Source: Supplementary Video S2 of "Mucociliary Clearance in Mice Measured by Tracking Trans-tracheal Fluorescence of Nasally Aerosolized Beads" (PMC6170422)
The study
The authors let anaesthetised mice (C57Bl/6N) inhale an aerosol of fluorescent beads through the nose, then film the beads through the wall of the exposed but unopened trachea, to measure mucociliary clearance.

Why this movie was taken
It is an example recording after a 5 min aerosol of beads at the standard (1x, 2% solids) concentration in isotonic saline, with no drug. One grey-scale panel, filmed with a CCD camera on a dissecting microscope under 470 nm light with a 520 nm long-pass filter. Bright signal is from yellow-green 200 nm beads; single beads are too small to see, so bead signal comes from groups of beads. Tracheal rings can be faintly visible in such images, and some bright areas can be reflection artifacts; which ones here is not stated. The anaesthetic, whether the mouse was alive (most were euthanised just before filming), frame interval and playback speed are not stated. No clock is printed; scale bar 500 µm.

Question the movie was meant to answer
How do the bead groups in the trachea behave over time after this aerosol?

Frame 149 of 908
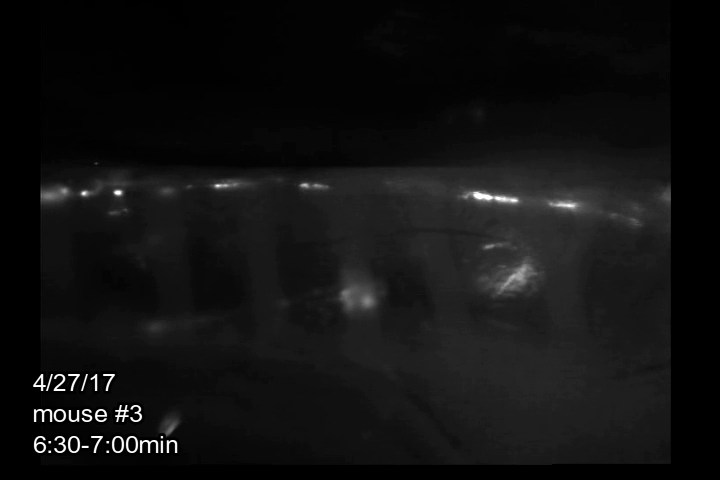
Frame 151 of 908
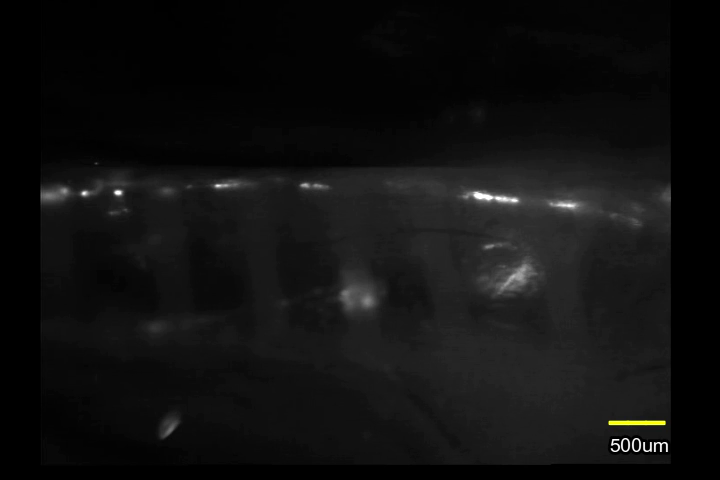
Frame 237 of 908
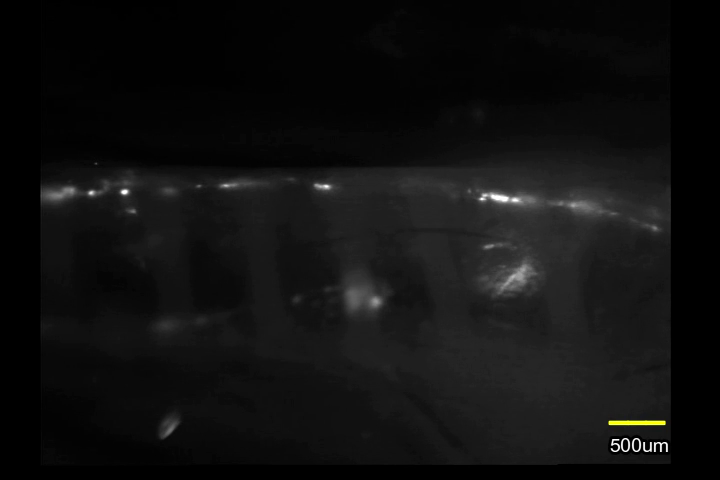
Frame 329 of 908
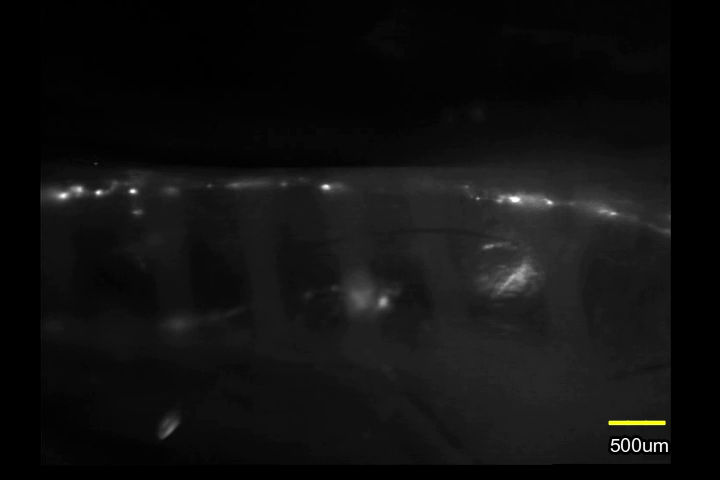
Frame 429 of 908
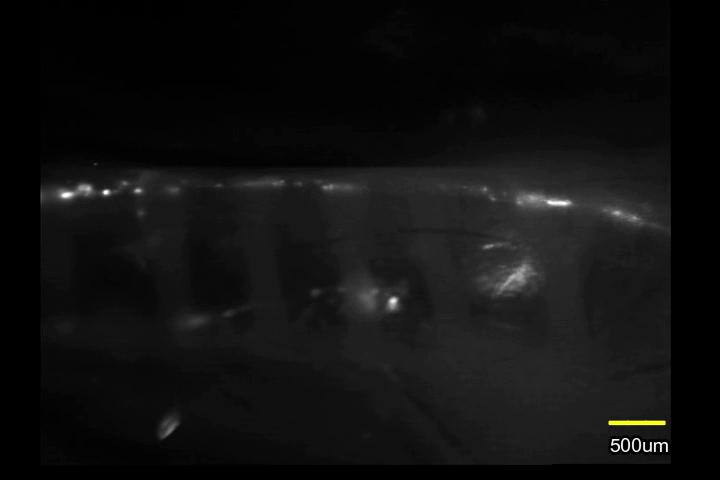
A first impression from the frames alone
One strand about 1 mm long may link smudge and trailing spot, then go slack. Seen: the smudge and the small spot behind the cluster stay about 1.1 mm apart from about frame 149 to 441, although rings and gaps lie between them. The distance then shrinks to roughly 0.9 mm by frame 829, as the front spot slows near the next ring while the smudge continues. From about frame 600 a thin line joins them, and late in the movie it looks gently curved. The notes treated the trailing spot as a separate slow piece and the line as part of the smudge. Inference: a single long mucus strand spanning several rings could be carried under slight tension, then shorten or buckle when its front slows. Known: airway mucus can form strands and bundles, classically from glands, which in mice are confined to the upper trachea, so a strand this long would be informative about origin.

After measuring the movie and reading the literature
A shared conveyor path, not a slackening strand
In one film of a mouse windpipe, two groups of beads that looked joined by a strand going slack are more simply explained as groups riding one after another along the same curved track, which slows down at one place.

The question was whether a dim smudge and a small bright spot, about 1.1 mm apart on the tracheal wall, are the ends of one mucus strand that first pulls taut and then goes slack. The decisive tests, staining the mucus and cutting it chemically, cannot be done on a film, so what follows concerns bead motion only, in one pair of objects in one mouse.

Part of the description holds. The smudge's brightest point stays 1.11-1.15 mm behind the spot until about frame 351, and the distance falls to 0.80 mm by frame 907. A fine, gently bent line does join them late. The tissue does not drift.

The mechanical reading fails. The smudge is a poor end-marker, because it blurs and shifts under the rings; a sharper knot ahead of it closes on the spot from 0.86 to 0.50 mm. No line is detectable behind the spot in the 'taut' period; the clear window fills from the rear after about frame 475 and is continuous only around frames 670-715. Bare or very faint mucus would be missed. The bend is not slack: the line lies within about 2 px of the track the spot had already travelled. The supposed ends do not change speed together (r = 0.20 and -0.07).

The slowing seems to belong to the place. The leading dot and the spot crossed the same 0.4 mm about 300 frames apart with nearly the same slow-fast-slow sequence (detrended r = 0.84, chance at most 0.40). Speeds taken from the other objects predict the spot's path to 3.0 px, against 15-19 px for rigid links and 18 px for constant speed.

Several results weaken this. Only 1 of 3 pairs shows strong position-locking; knot-spot is weak (0.31) and smudge-knot is at chance. Spot and leading dot also correlate at the same moment (0.59). Within frames 149-441 alone a rigid link fits as well. The S2 mid-wall map failed and S3 was uninformative; S1 and the S2 edge support it.

The best account, about 80%, is a conveyor: bead groups and a trail follow one route and bunch where transport slows, for an untested reason. Ring optics may exaggerate the final near-stall. In S3 a trail lengthens rather than shortens.

The source paper already shows rafts coalescing into streams and widely varying raft speeds. A later mouse study describes non-linear streams moving at different rates, and no tracheal glands. The movie gives no evidence on gland strands.

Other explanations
1. One continuous ~1.1 mm mucus strand under tension, then slack: about 5%. For: coaxial objects, a continuous line late on, and a rigid link that fits f149-441 to about 4 px. Against: no detectable line behind the spot before about f600, fixed curve, no same-time coupling of the ends, and speeds predicted without any link.
2. Very faint mucus joins the groups but is passive, carried and compressed by the same speed pattern: about 11%, not excluded, since unlabelled mucus is invisible. It adds nothing that the pixels require.
3. Slowing is wholly a ring-edge optical effect: about 4%. For: ring scatter blurs objects and shifts brightness peaks, clearly so for the smudge. Against: slowing begins at x 306-312, in the clear gap before the ring at about x 340, where both the spot and the leading dot stay sharp, and the match survives leaving out x above 342. Optics probably add to the near-stall at x 345-350.
4. Constant spacing is peculiar to this pair: not supported. Of 58 edge pairs 90-160 px apart, 47% also kept spacing within 8% over f149-441 (some edge tracks merged and pairs share members, so indicative only).

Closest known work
PMC8959816 (opened; a later mouse study citing this paper as its own earlier work) is the nearest: on tracheal walls beads move as streams or rafts, often non-linear and 'moving at different rates', with sparse ciliation (~42%); it says the mouse trachea has no submucosal glands. Same: routes, streams, uneven rates. Left as new: only that one group repeats another's speed at the same place, in one strong pair.
PMC6170422 (source, opened): rafts coalescing into streams.
PMC8620232 (opened in part): pig surface-goblet-cell mucus threads collect beads into rows and gather into slower assemblies. Same: lines of beads that gather. Differs: pig, stained or lectin-labelled.
PMC9060506 (opened in part): CF pig gland strands recoil elastically. Differs: no recoil or backward jump of the tracked spot or knot here.
PMC5596833, PMC10661087, PMC7541087 (abstracts only): gland mucus bundles or strands, some millimetric, in pigs and other large animals.
PMC5429620 (abstract only): two-photon imaging of clearance in mouse trachea.
Fakih 2020 (mouse mucus clouds): seen only as a citation, not found in the search.

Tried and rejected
Contrast-enhanced stills to look for an early continuous line: broken at the clear gap before about f600. Rigid-link model: misses by 15-19 px over the movie, but only 3.5-4.3 px within f149-441. Constant-speed model: misses by 18 px. Slack as added contour: contour/chord 1.010-1.017; it uses the composite route, so the separate ridge-height comparison is the direct test. Whole-band S2 mid-wall map: failed, r = 0.05. S3 map: uninformative. Same-place test on smudge and knot: no better than chance. Same-time test of spot and leading dot crashed in a check, was rerun in a check: r = 0.59, partly against the reading.

